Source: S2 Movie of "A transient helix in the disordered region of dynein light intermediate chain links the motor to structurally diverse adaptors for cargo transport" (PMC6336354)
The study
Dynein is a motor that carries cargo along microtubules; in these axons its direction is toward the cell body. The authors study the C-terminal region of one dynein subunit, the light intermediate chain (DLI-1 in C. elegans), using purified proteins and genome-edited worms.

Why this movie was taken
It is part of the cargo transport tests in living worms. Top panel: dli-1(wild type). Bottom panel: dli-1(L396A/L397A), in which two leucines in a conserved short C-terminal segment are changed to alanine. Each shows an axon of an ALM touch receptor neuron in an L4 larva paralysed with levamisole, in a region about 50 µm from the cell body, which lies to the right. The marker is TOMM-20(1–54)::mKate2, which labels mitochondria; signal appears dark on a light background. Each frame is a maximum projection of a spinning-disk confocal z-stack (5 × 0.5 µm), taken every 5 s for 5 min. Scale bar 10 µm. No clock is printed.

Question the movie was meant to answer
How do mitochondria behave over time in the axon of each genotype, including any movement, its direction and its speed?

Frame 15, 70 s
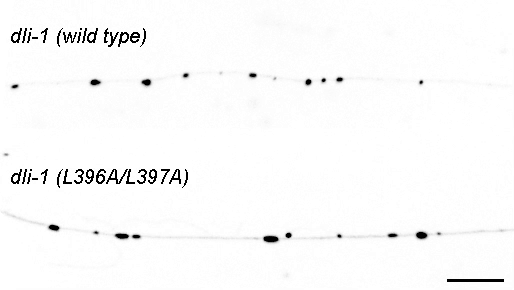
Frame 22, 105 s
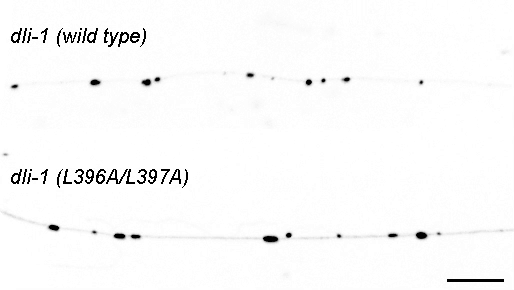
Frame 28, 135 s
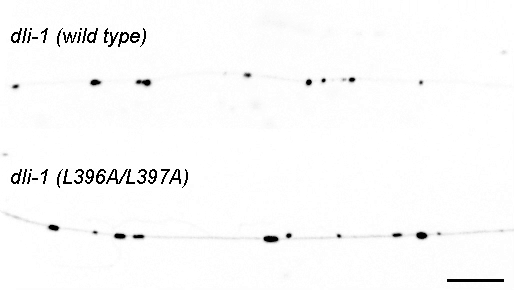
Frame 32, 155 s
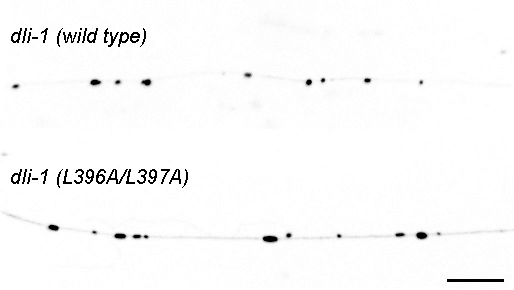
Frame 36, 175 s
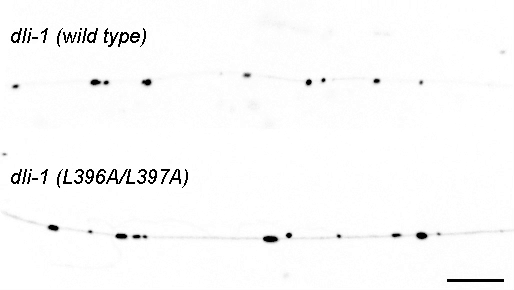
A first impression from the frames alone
The stalled somaward mitochondrion switches to sustained travel about when the fast fragment may reach it. Seen: from 70 to 125 s the mitochondrion gains only about 1 µm net (about 0.02 µm/s) and slips back. From 135 to 220 s it gains about 10 µm (about 0.12 µm/s) with pauses but no clear slip. The fragment launches somaward at 125-130 s, faint material lies just behind the mitochondrion at 135 s and ahead of its tip at 145 s, and it is not separate by 155 s. Inference: a fast organelle carrying active dynein and adaptor might join a weakly driven one and supply motors. Coincidence or loss of a tether are strong alternatives, and the material at 135 s may not be the fragment.

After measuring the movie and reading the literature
A stalled mitochondrion restarts as a fragment arrives
In one worm axon a hesitating mitochondrion began a sustained run toward the cell body within the same 5 seconds that a tiny fast fragment may have caught up with it, but this single event cannot show that the fragment started the run.

First, what fails or cannot be tested. Motor supply predicts that the fragment's light stays with the mitochondrion through the run; it was not seen to stay. A motor label, faster frames and more axons are not available. This is 1 event in 1 axon.

The behavioural change is seen. From 70 to 125 s the wild-type mitochondrion gains 1.0 µm (0.018 µm/s), slipping back near the end. From 135 to 220 s it gains 9.8 µm (0.115 µm/s) without a real slip. Neighbours do not shift, so this is not drift. "Stalled" is slightly strong: it advanced 1.2 µm in frames 20-23 before recoiling.

The fragment is also seen. A dim punctum jumps somaward at no less than 0.97 µm/s between 125 and 130 s, unchanged in brightness, and is not seen free again. At 135 s a spot lies just behind the mitochondrion. Its identity is open. The total light rises by about one fragment at that frame, for every blur width tried (2.1 to 5.8 SD), and a fragment-sized nub leads at 145 s. Yet the mitochondrion's own tail lay at the same pixels at 110-115 s, before the launch, the spot is brighter than the fragment, and the excess is gone by 150-155 s. I put contact at about 55%.

Causation is much weaker, about 10%. At 135 s the body had already moved 1 µm and stood clear of the spot, so the run began before visible docking, though an unseen touch between frames is possible. The earlier stretch with a fixed rear, then recoil, looks like a pinned organelle straining; release of the rear would explain the start. The anterograde mitochondrion restarts twice without a fragment joining, and a random launch would match a restart of this track about 1 time in 10. In the mutant, 1 of 1 joining examined gave no run, a weak control because dynein there is impaired.

One addition: at 205-210 s a piece about as bright as the fragment (780-890 against about 900) is left at x 398, and the mitochondrion stops about 10 s later. It may be another piece, or a rear end pinned at the stop.

The source paper prints this kymograph as Fig 7F, with dot and left-behind trace unmarked, and analyses averages. Joining and splitting of moving axonal mitochondria is known; only the coincidence with a restart is left as new. The most relevant kiss-and-run paper could not be opened. Imaging at 5-10 frames/s over many axons with labelled dynein and time-shifted controls would decide.

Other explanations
1. Tether release alone, with the frame 28 spot being the mitochondrion's own tail: about 35%. For: same pixels and similar brightness as the frame 23-24 tail, recoil in 24-26, no retained excess. Against: total flux rises at frame 28 and did not when the tail was stretched. Clipping at 255 and the assumed blur width weaken this; at the narrowest width it is only 2.1 SD.
2. Coincidence: the larger part of the non-causal probability, and compatible with rival 1. For: 1 event, post hoc, about 1 in 10 by chance, two spontaneous restarts of the other mitochondrion.
3. Axon-wide cue: under 10%. The anterograde mitochondrion restarts at frames 28-29 too, but step speeds do not correlate (rho 0.15, p 0.42) and its stall is where its outline merges with a stationary neighbour.
4. Fragment supplies dynein or pulls: about 10%. For: nub in front at frame 30; stop about 10 s after a fragment-sized piece is shed. Against: run starts before visible docking, light not retained, no motor label, the one mutant joining gave no run (impaired dynein, so a weak control).
5. Fragment merged with the mitochondria at x 308 or 323, or left focus: possible. Neither gains flux.
6. Drift or frame artefact: rejected. Neighbours at 94, 147, 308 and 421 hold position with SD under 0.4 px; the intensity step at frame 48 comes later.

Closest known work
Nearest opened: PMC4705540, Drosophila axons. Stationary and moving mitochondria, and pairs of moving ones, fuse and split regularly, including combined fusion-fission and moving together after fusion. Very small ones entering another without a size change were excluded as undecidable, as here. Left as new: only the timing of a restart with a possible joining, in 1 event.
PMC8216566 (opened): model in which restarting and transient fusion are alternative exchange routes; restart is not caused by fusion.
PMC9626967 (opened): review of tug-of-war motility and kiss-and-run.
PMC5997755 (opened): C. elegans touch neuron mitochondrial transport; no joining event in the passages read.
PMC6890474 (abstract only): RNA granules hitchhike on lysosomes; different cargo.
PMC2771091, Liu et al. 2009 kiss-and-run (not open): could hold a closer match.

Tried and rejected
The first view_frames crop missed the axon and the first kymograph band only clipped it; redone in a check. Raw flux was unreliable because the mitochondrion saturates. The first censored fits let the blur width vary and some values hit their bounds, so I repeated them at three fixed widths: the frame 28 excess held, retention did not, and my earlier statement that the body kept its light was weakened, since a compact body at frame 27 fits unusually low (7,150). The faint spot at x 333 is not the fragment; both are visible in frame 27. An axon-wide restart was not supported. S1 shows many crossings but another cargo and time scale. Ten searches found no paper on fragment-triggered restart.

